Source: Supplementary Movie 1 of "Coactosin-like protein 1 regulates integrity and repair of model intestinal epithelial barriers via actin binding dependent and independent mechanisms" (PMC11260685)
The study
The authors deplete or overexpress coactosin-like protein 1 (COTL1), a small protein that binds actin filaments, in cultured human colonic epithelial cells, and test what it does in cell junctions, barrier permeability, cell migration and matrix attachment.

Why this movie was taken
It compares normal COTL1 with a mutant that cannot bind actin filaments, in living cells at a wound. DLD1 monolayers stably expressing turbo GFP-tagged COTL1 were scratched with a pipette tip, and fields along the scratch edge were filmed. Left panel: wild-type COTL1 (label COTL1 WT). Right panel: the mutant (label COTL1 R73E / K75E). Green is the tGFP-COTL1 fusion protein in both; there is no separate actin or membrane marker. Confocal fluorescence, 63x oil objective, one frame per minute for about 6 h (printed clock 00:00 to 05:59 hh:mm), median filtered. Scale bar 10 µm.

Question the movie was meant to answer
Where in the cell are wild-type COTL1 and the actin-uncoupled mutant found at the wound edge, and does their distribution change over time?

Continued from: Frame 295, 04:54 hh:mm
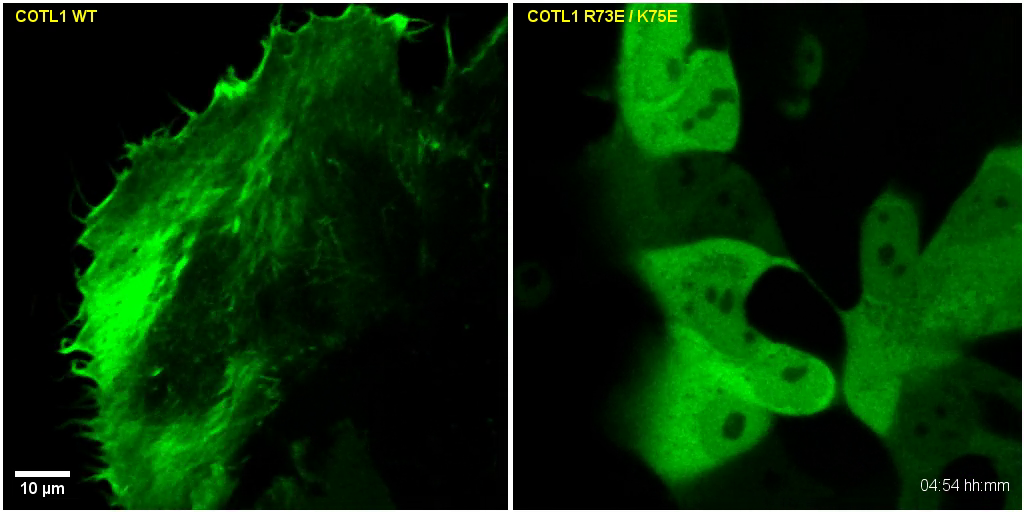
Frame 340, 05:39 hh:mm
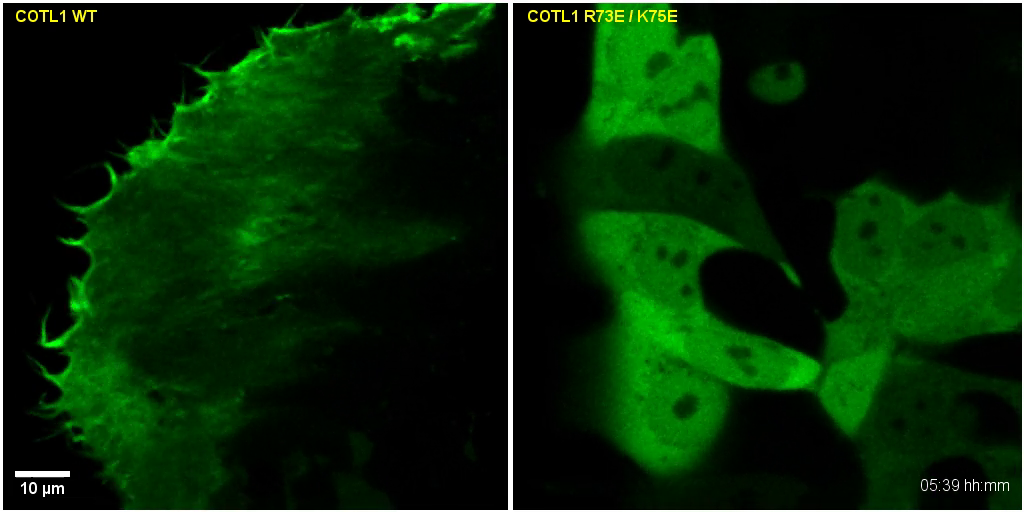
The wild-type cell is dismantling its dense lamellar band and regaining ground, mostly along its lower front. As the band thins, COTL1 piles up in an intense cable along the edge bordering the upper rear gap at about 04:58-05:00. By 05:02 only a patch is left at the wound margin, with fine, wavy fibres exposed where the dark region had been, and the cable collapses into a bright node. The node peaks around 05:07 and disperses by 05:16, as if a contractile cable had gathered and relaxed. A brief focus forms at a marginal notch at 05:16, and by 05:24 oblique bundles gather in mid-cell, then fade. Such turnover fits COTL1 following successive contractile assemblies. The lower margin advances roughly 3-6 µm, with a COTL1-rich patch on it at about 05:24-05:34, and the upper margin up to 3 µm, while the scallops deepen, still lined by COTL1. The rear gap fills with a bright ruffled edge by 05:09, so the detachment I suggested was temporary at best.

The mutant cells keep migrating: middle and lowest nuclei travel about 10-12 µm, others 4-6 µm. Only the middle pair clearly moves faster than before, while the lowest keeps its pace of about 0.2 µm/min. The middle cell's rounded rear tapers to a bright point, probably compressed cytoplasm under tension. The upper tether loses its visible link to the followers and leaves a short bright stub on the migrating group. No front gains a mutant rim.

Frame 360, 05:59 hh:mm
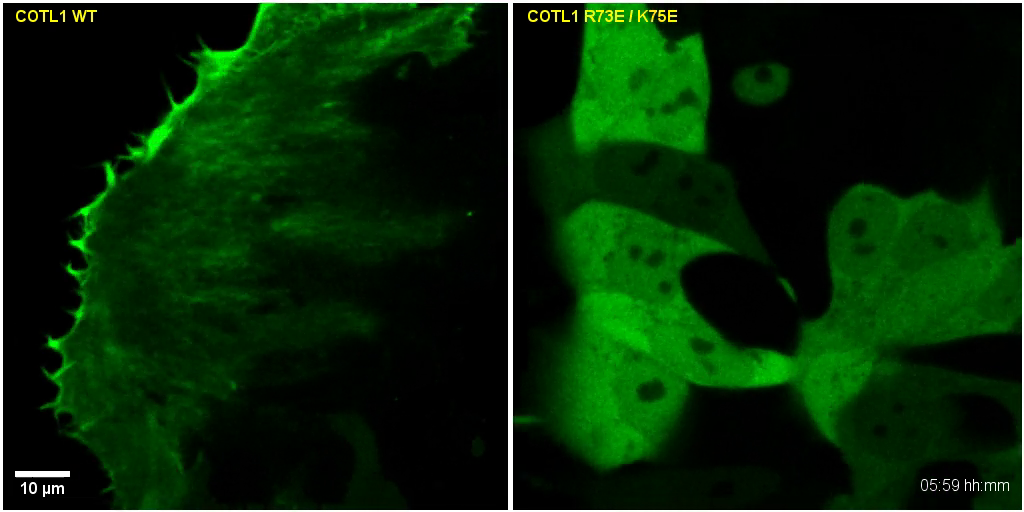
The wild-type cell ends the movie pushing out its upper front, where COTL1 becomes strongly concentrated. Its upper margin gains roughly 2-4 µm, and after about 05:52 separate scallops and spikes there merge into a straighter, thick, COTL1-rich border, suggesting dense or folded protrusive actin. Elsewhere spikes shorten and scallops become shallower. Behind the front, fibres condense into a bright focus by 05:49-05:52 and spread out by 05:56, probably another contraction and release, though focus may contribute.

The mutant cells keep migrating: the two lowest leading nuclei move about 6-7 µm, the other leading ones 2-5 µm, the right-hand followers about 2 µm. The dim cell spreads a faint lamella farther into the wound, and the lowest cell's rear tapers, still without a mutant rim.

Over six hours, wild-type COTL1 therefore stays at the margin and follows changing fibres, while the mutant stays diffuse, supporting actin binding as what positions COTL1. The mutant cells' movement, however, says little about COTL1's necessity, because they may retain their own COTL1.

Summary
At a scratch, epithelial cells normally push out branched actin and restrain it with contractile bundles. The wild-type cell's upper and middle front advanced about 7 µm, mostly in the first 30-50 min, held until about 02:50, then crept forward another 4-7 µm by the end, with a late upper push. Its margin became deeply scalloped by 01:15, with concave arcs between spikes, suggesting tension balancing protrusion. Deeper in, COTL1 moved between streaks around the cell body (01:41), a lower mass with fibres (02:47), a broad lamellar zone (04:19) and a faint mesh behind a thick border (05:59), while the rear lost nearly all its signal between about 02:25 and 04:36. Probably COTL1 follows filaments as they assemble, contract and disperse. Whole-cell brightness flickers with focus in the first 100 min or so but is steady after about 02:50, so the later changes are more trustworthy; slow focus drift remains possible.

The mutant stayed diffuse, filling cytoplasm and nuclei. Its cells nevertheless moved into the wound: leading nuclei travelled roughly 40-55 µm between 01:41 and 05:59, while fronts spread, rears withdrew and tethers and gaps formed. Without myosin or adhesion markers, the mechanics remain inferred.

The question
The movie answers clearly for these cells, but only partly as a general comparison. Wild-type COTL1 marks the wound margin and spikes throughout: over the upper and middle front the rim is about 1.2-2.7 times as bright as the cell 3-4 µm inside. Along the lower front it is outshone by the bright lamella behind it from about 02:25 to 04:54. At the end it is strongest along the upper margin (05:59). The mutant's signal instead falls toward every free edge measured (about 0.5-0.85 of the interior), with no lasting rim even on spreading fronts (02:47, 04:19). Its cells move, but its pattern hardly changes. This supports actin binding as what positions COTL1, and fits T cells, where the same mutant cannot restore lamellipodial protrusion after COTL1 loss [PMC3890291]. Limits are one field per construct, no actin marker, and a mutant focal plane through nuclei that could miss thin basal edges. It does not test whether migration requires COTL1.

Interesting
First, the mutant enters nuclei but is weaker in probable nucleoli (from about 00:10), whereas the wild-type cell's central region is mostly dark. Actin binding may retain COTL1 in the cytoplasm. Confidence is moderate for mutant entry, low for the difference, since focus differs. Test with a DNA dye, z-stacks and nuclear-export inhibition.

Second, wild-type COTL1 bundles and foci repeatedly form and disperse over roughly 5-30 min, as when a cable along an opening gap collapses into a node and disperses (04:58-05:16). COTL1 may report, or help stabilise, pulsed contractile networks. Confidence is moderate for remodelling, low for contraction. Test by imaging F-actin and myosin II with COTL1 in z-stacks, with and without blebbistatin, and by photobleaching COTL1.

Third, mutant cells travel far while the wild-type front gains only about 10-15 µm in six hours. Extra actin-bound COTL1 might stabilise the front and slow turnover, or this one very large wild-type cell may be atypical. Confidence is low. Test by tracking many expression-matched cells, including tGFP-only and COTL1-depleted cells rescued with either construct.

